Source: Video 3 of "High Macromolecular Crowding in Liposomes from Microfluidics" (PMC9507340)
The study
The authors make water-in-oil-in-water double emulsion droplets in PDMS microfluidic chips, as templates for synthetic cells with a crowded interior, and test ways of using flow to act on the oil layer. No living cells are filmed.

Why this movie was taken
It shows a second, separate chip with engineered wells meant to hold droplets in place while outer solution flows past; each well has a hole intended as an exit for oil. Each droplet has an inner aqueous core (for this device, 80 mg/mL Ficoll PM70 as crowder), a middle oil phase (n-octanol with the lipids POPC, POPG and cholesterol) and an outer aqueous phase with Pluronic F-127. Methods give 5 µL/h for loading droplets and 50 µL/h for the outer-phase flow; the rate and flow direction in this clip are not stated. Single greyscale transmitted-light view, no fluorescence. Printed clock 0 to 100 s, 21 frames, so about 5 s apart if evenly spaced. Scale bar 200 µm.

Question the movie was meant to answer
What happens to the droplets, and to their oil and aqueous parts, in and around the wells under flow?

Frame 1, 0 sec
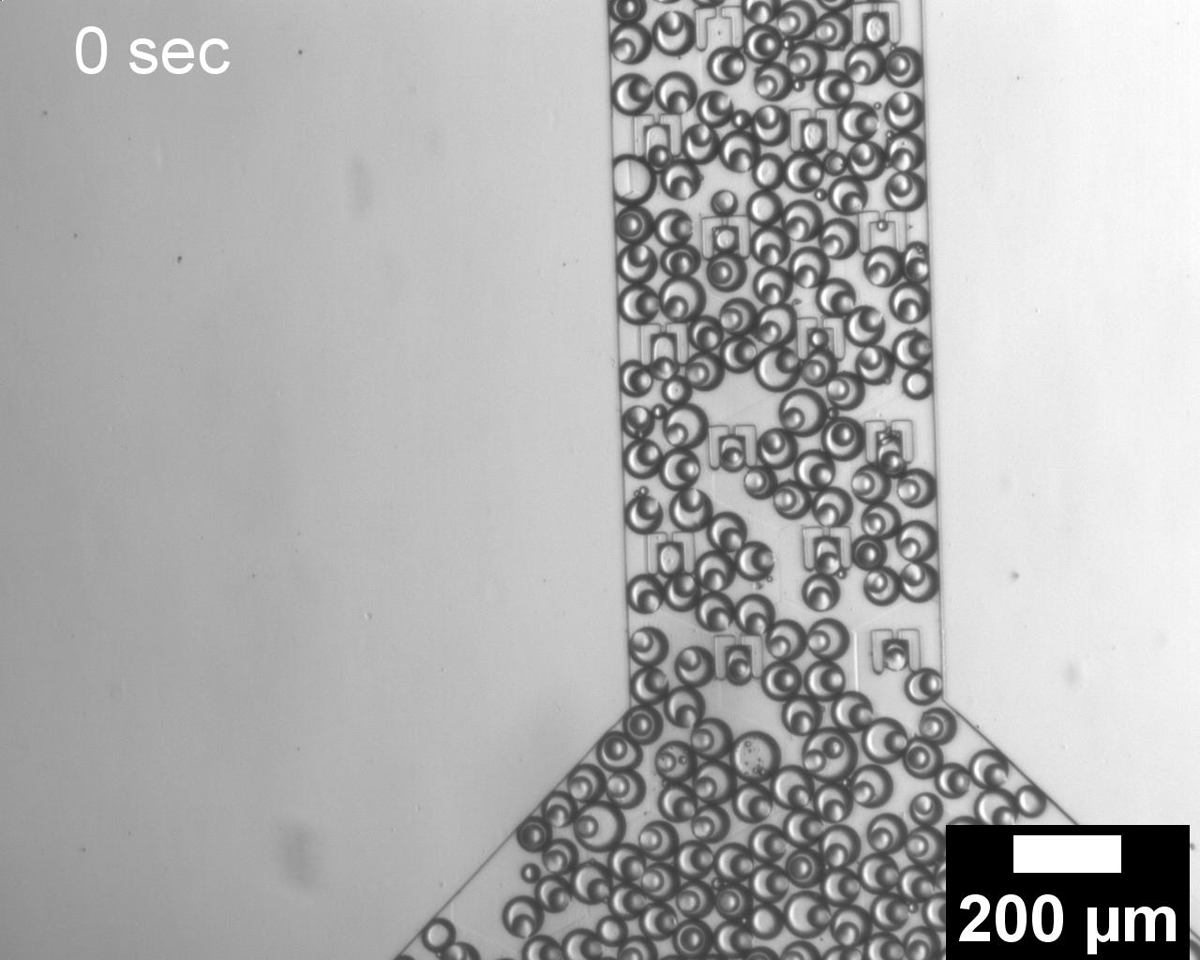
The objects are cell-sized compartments, not cells: each double emulsion droplet encloses a Ficoll-crowded aqueous core in octanol carrying POPC, POPG and cholesterol, surrounded by Pluronic solution. Lipids and Pluronic should coat the two oil-water interfaces and slow coalescence. In related octanol-based systems, the oil can draw into a pocket and bud off, leaving the core wrapped in a lipid bilayer. This chip asks whether a well can hold a droplet while flow drives its oil out through the hole, or whether core and oil move together.

At the start, most droplets are intact and still oil-rich. Free ones are round, roughly 70–80 µm across, with a smaller sphere, probably the core, sitting off-centre, so the oil shell is uneven. The refractive index step makes the interfaces visible, but brightness alone does not identify each phase. The population is mixed: one droplet holds two inner compartments, and another only tiny inclusions.

Many wells are already occupied, and their droplets are confined and elongated, with a rounded part near the mouth. The mouths face the wide, crowded chamber, suggesting flow from there toward the holes, though one frame cannot show motion. No oil release or core escape can be established yet.

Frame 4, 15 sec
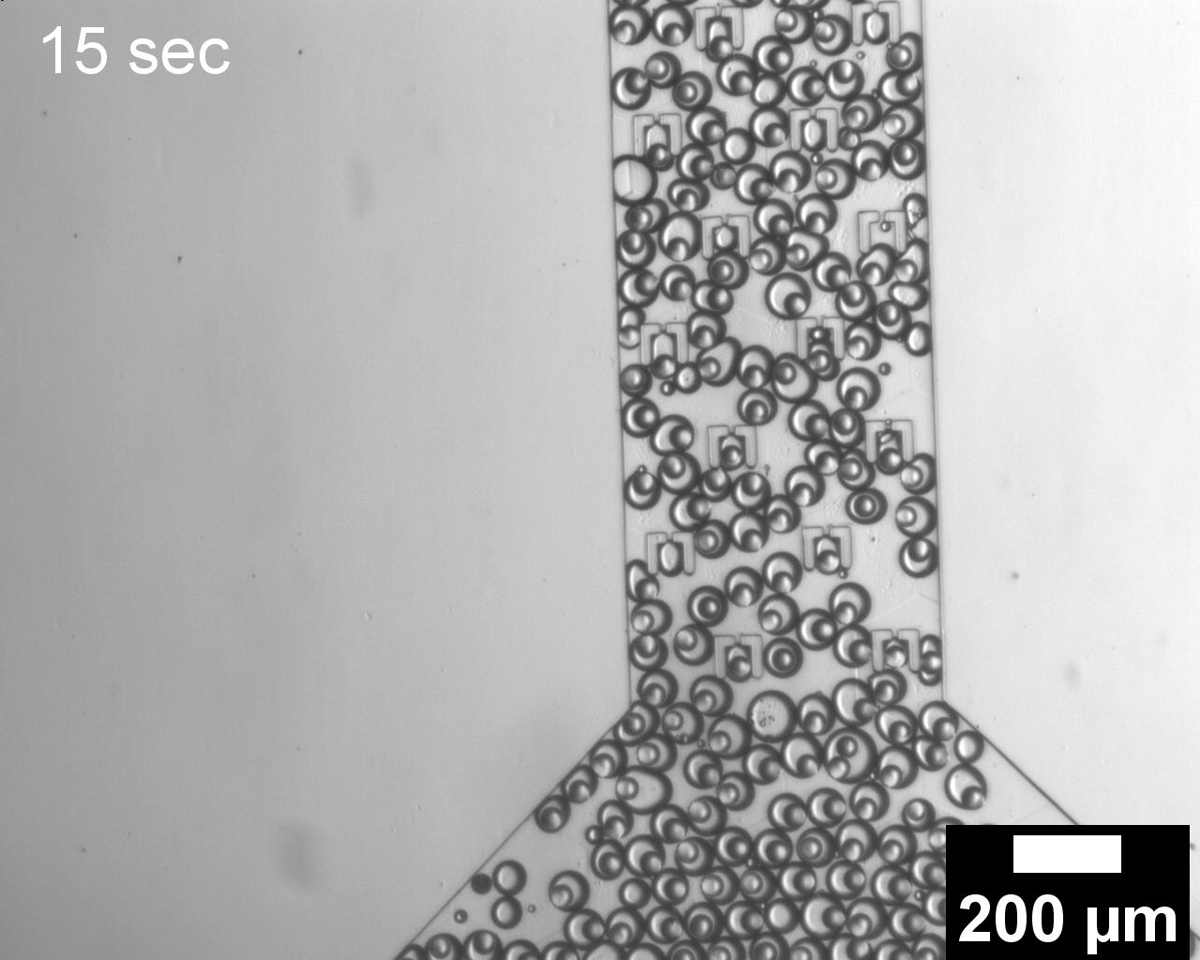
The outer flow now carries whole droplets from the chamber into the well channel, after about 10 s of slow shuffling with a gap at the junction. In the last 5 s, droplets there surge forward and close it; the large speckled droplet advances about 65 µm. This supports the earlier inference of flow toward the holes, though the start is uneven, probably because pressure is still building or crowded droplets jam and release.

The wells catch some passing droplets. The empty one furthest along gains a droplet. Mid-channel, a larger cored droplet enters behind a small droplet already in the well and presses it toward the hole, so this well now holds a stack of two. Already trapped droplets stay put while free neighbours move past, but the surge presses some of them forward: their blunt leading faces begin to taper toward the holes. Free droplets mostly keep core and oil together, as expected if lipid and Pluronic stabilise the interfaces.

A small bead now sits at one well's hole, where small fragments already lay ahead of the captive at 0–10 s. It is probably one of these being pushed out, so oil removal is not yet shown.

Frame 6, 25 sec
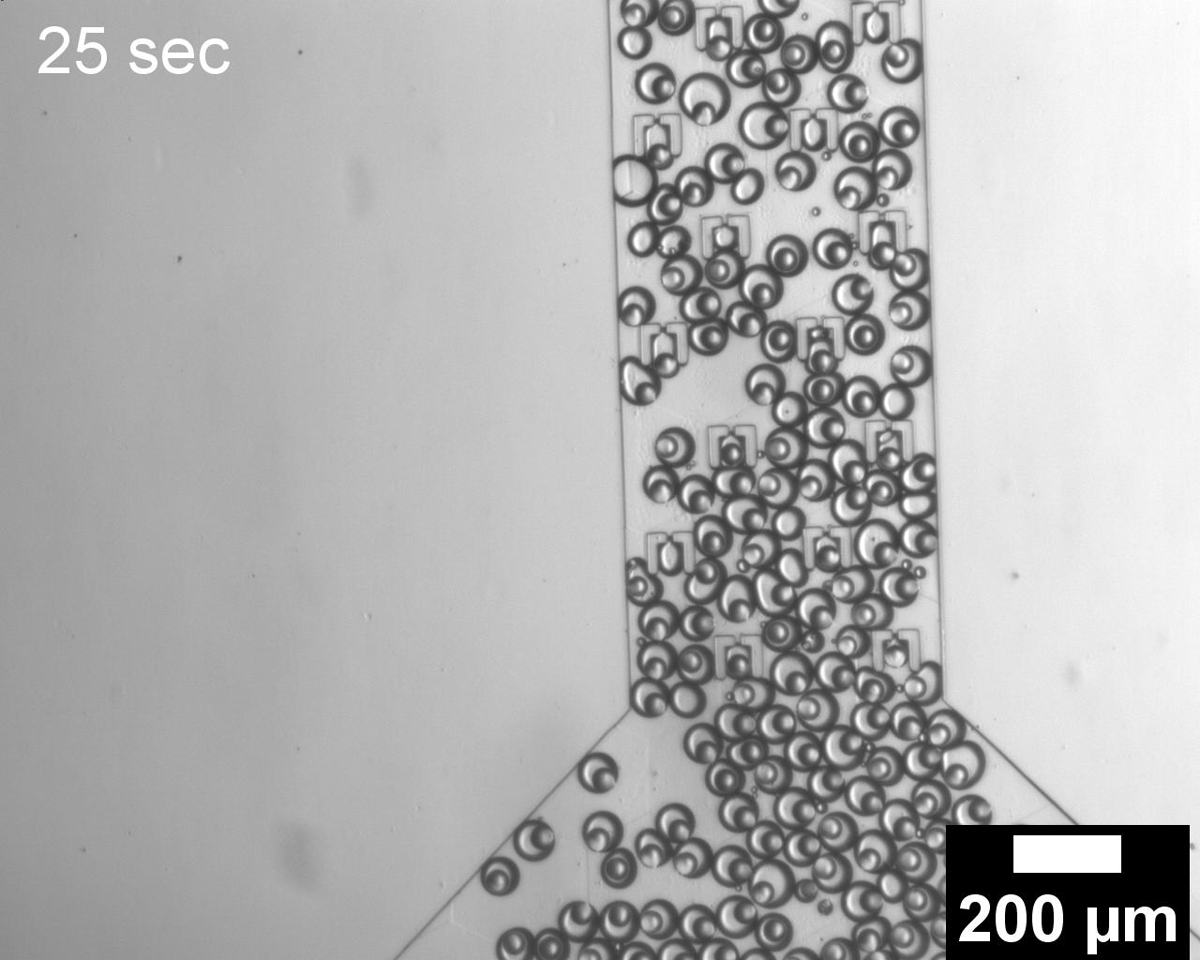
The outer flow now drives the droplets much faster: the large speckled droplet covered roughly 650 µm in the first 5 s, about ten times its previous step, and has since apparently left the view. Droplets follow from the chamber as a packed mass that fills the near half of the channel, while the chamber empties along one side. This fits a jam that gave way, or pressure still building.

The vacant well beside the far wall catches a passing droplet within 5 s. A small bead resting there since the start is pushed up to the hole ahead of it and is gone by 25 s. The new captive already has the trapped form, an elongated part inside with a rounded part at the mouth, so confinement reshapes a droplet within seconds. Droplets already trapped stay put despite the faster stream. So does a large, apparently coreless one braced between the opposite side wall and the neighbouring well; lodging in that gap would hold it, though it may also adhere.

The wells act as traps so far, and several captives now point toward their holes, as if flow is pressing their oil forward. None has visibly pinched off a bead, so oil removal remains unproven.

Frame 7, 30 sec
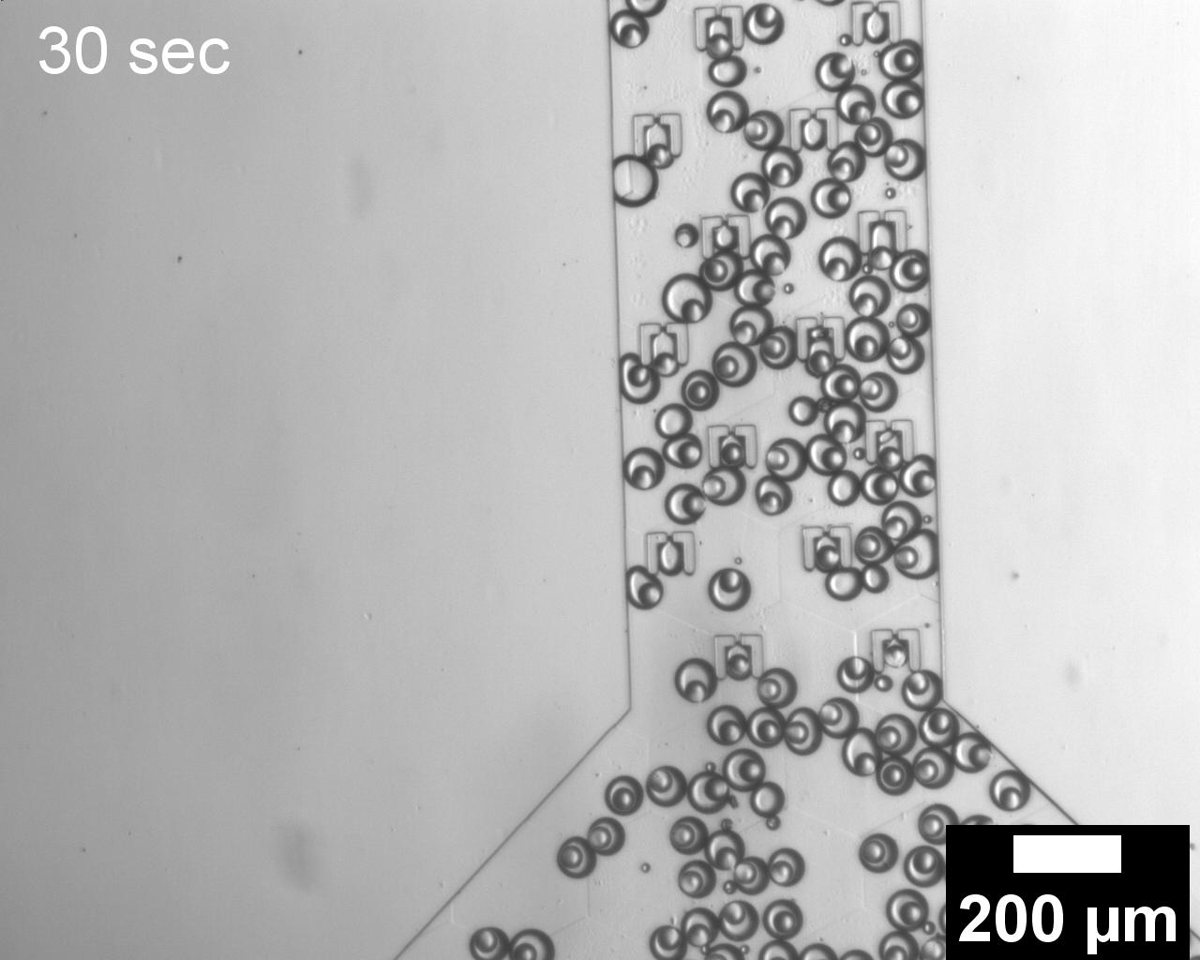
The flow has now flushed most of the packed mass past the near wells within 5 s, leaving droplets in loose chains and clusters with open solution between them. The chamber has thinned too, so the supply is running down. Many droplets that were squeezed against neighbours have given way to rounder ones that still contain cores, suggesting that crowding deforms the shells elastically, with interfacial tension restoring them, and does not generally rupture them.

All visible wells are occupied, and their droplets keep their position and almost the same shape through this surge, with several leading faces still drawn to a point at the hole. Filled wells now mostly act as obstacles: one mid-channel droplet stays lodged behind an occupied well, and others linger along the side walls, where flow is probably slower. The large coreless droplet also holds its place between the wall and the neighbouring well, as a droplet too wide for that gap would.

Small beads are also present in the chamber, upstream of every well, so at least some are satellites carried in with the sample. That weakens any reading of a bead near a hole as extracted oil; no trapped droplet visibly loses its shell here.

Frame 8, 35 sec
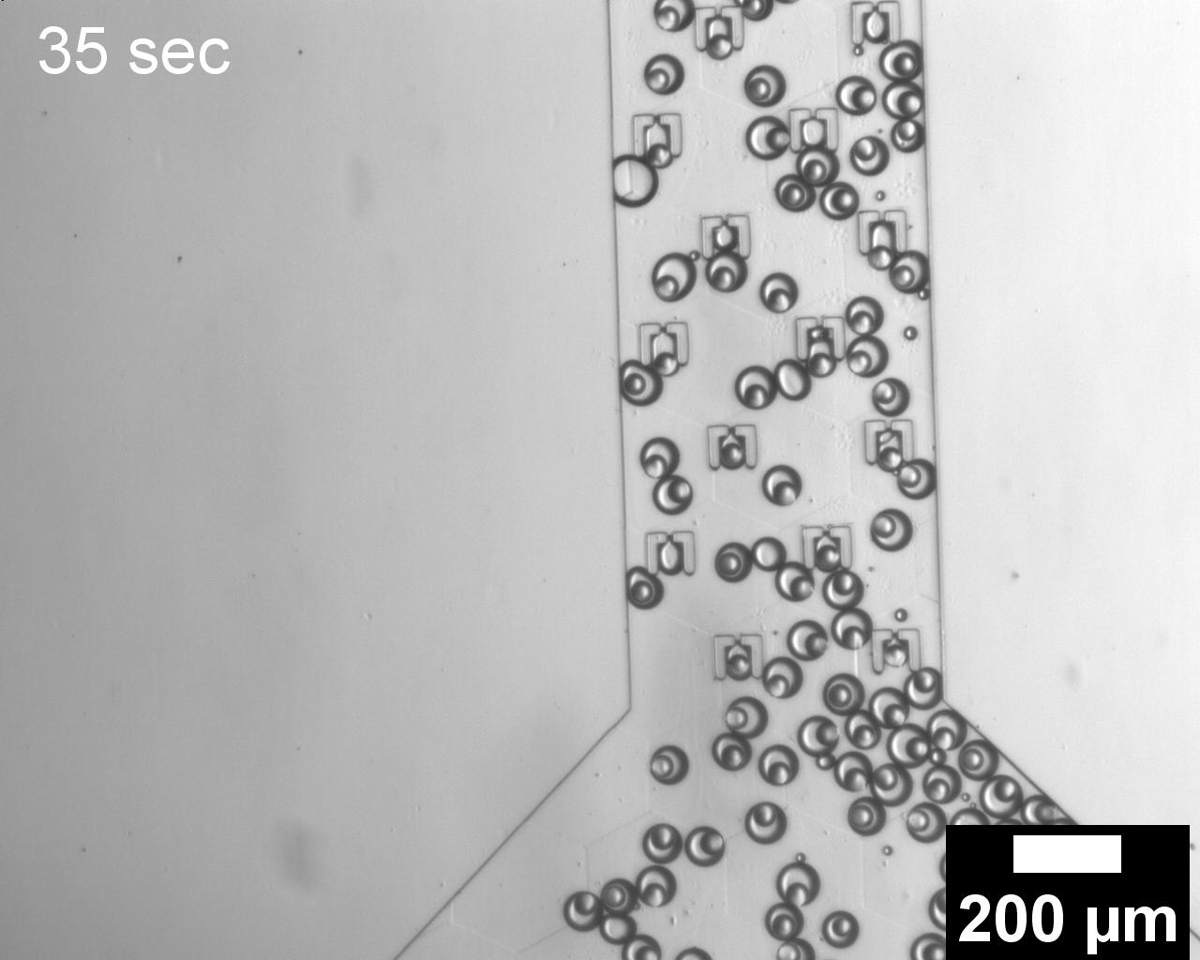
The outer flow keeps clearing untrapped droplets, leaving wide gaps of open solution in the channel. The stream is uneven: droplets now bunch along the chamber wall leading to the junction while the opposite side is sparse, probably because they crowd where the chamber narrows.

The wells keep their captives, but several are creeping forward: a leading point, blunt at the start, now reaches into the hole beside the coreless droplet and at some other wells. The advance is only a few micrometres, and no oil visibly leaves. Three free droplets now cluster at the mouth of one occupied well, supporting the idea that filled wells act as obstacles. Droplets in two recesses between a well and the side wall show cores in new positions; shear may have turned them, or newcomers may have replaced them. The coreless droplet stays in its gap against the wall.

A bead lies just beyond the hole of the well nearest the junction on the droplet-lined side. A similar bead was just upstream 5 s earlier and the captive keeps its blunt form, so it is more likely a passing satellite than extracted oil.

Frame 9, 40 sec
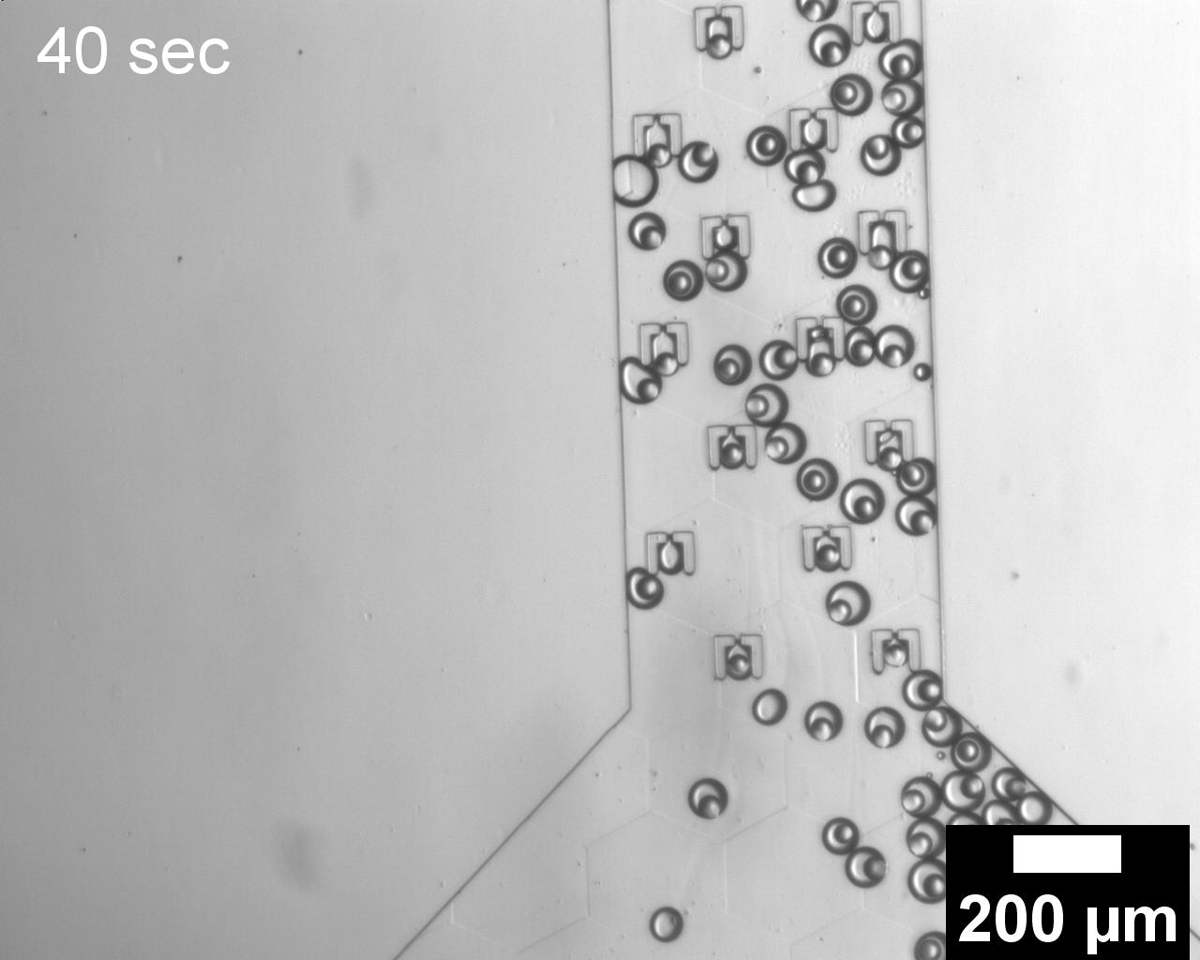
The outer flow has now carried away most of the free droplets. The near half of the channel is almost open and the chamber is sparse, except for droplets still packed along one converging wall. A single file from that wall suggests that droplets leave the pack a few at a time, delayed by contact with neighbours and slower flow near the wall.

The captives keep creeping into their exit holes. Beside the coreless droplet the leading tongue has now filled the hole to its outer edge, and several others are nearly as far, having needed about 25 s of flow to cross a hole only some 15–20 µm long. Such slow entry fits flow pressing on a meniscus that narrow walls resist. The rounded, core-like parts stay at the mouths. The bead beyond the hole of the well nearest the junction has gone without a visible change in its captive, which further supports a passing satellite rather than extracted oil.

Flow presses stalled droplets against obstacles: an apparently coreless one flattens behind a droplet at an occupied mouth, and one beside a side-wall well is visibly distorted. Neither visibly ruptures. Several stalled droplets show shifted cores, from rotation or replacement. Free droplets mostly keep their cores, so whole-droplet transport still dominates over oil removal.

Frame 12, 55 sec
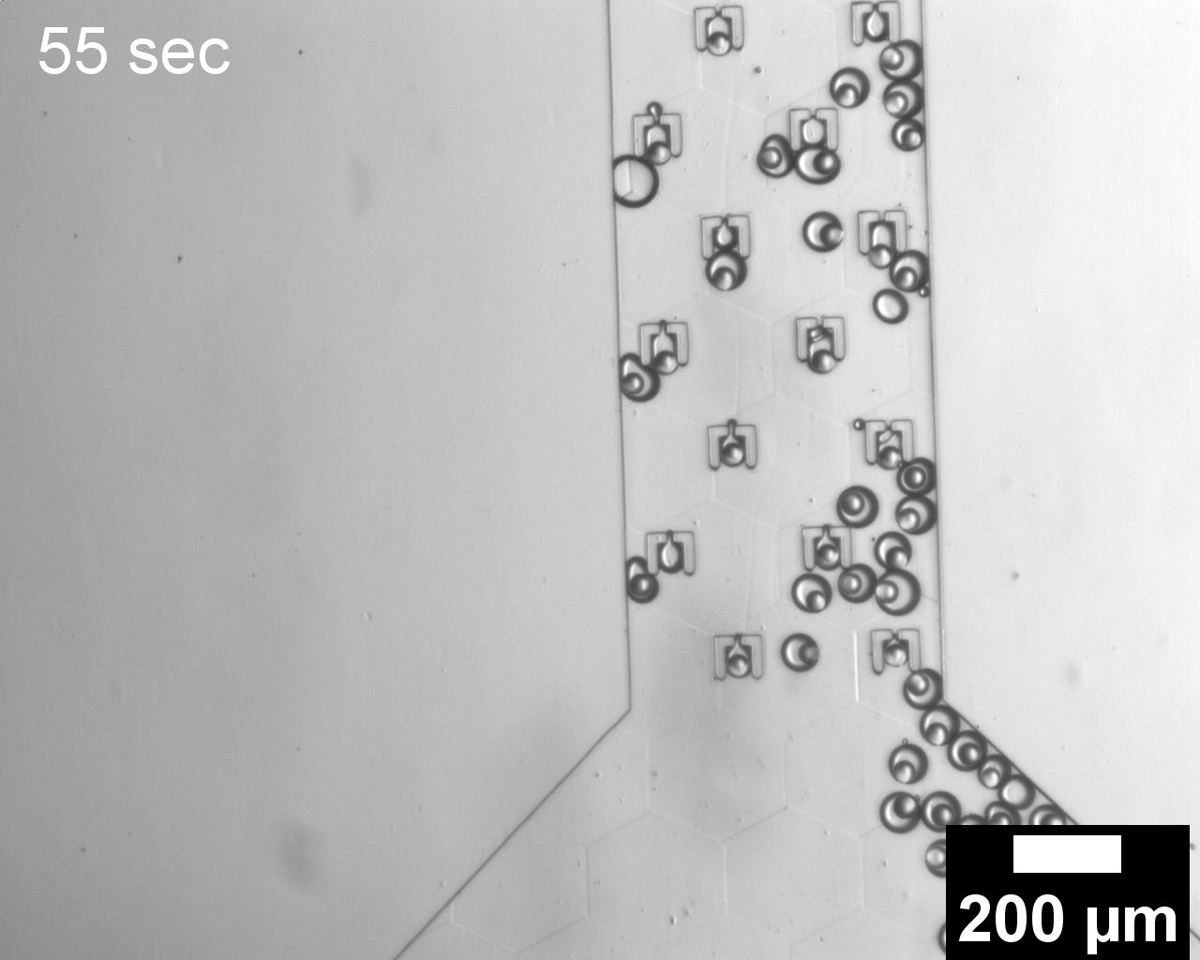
Trapped droplets now push liquid out beyond the exit holes while their bodies stay in the wells, the next step of the slow advance into the holes. At the well beside the coreless wall droplet, a small tip outside the hole by 45 s grows into a bead by 50–55 s, still joined to the captive by a neck. A mid-channel captive forms a smaller bead by 55 s, and several others have necks filling their holes.

Growth in place and the connecting neck argue against passing satellites. The liquid is probably oil: the rounded, core-like part stays at the mouth, though greyscale cannot prove its identity. Flow pressure probably has to overcome capillary resistance at the narrow hole; theory for droplets in slits likewise gives a critical pressure set by surface tension and slit size (PMC10673488). That would make extrusion slow at first and variable between wells. One far-wall captive keeps a blunt front that has not entered its hole. No bead visibly pinches off, so this is partial extrusion, not completed oil removal.

Meanwhile, free droplets still pass mostly whole, in batches from the thinning wall pack.

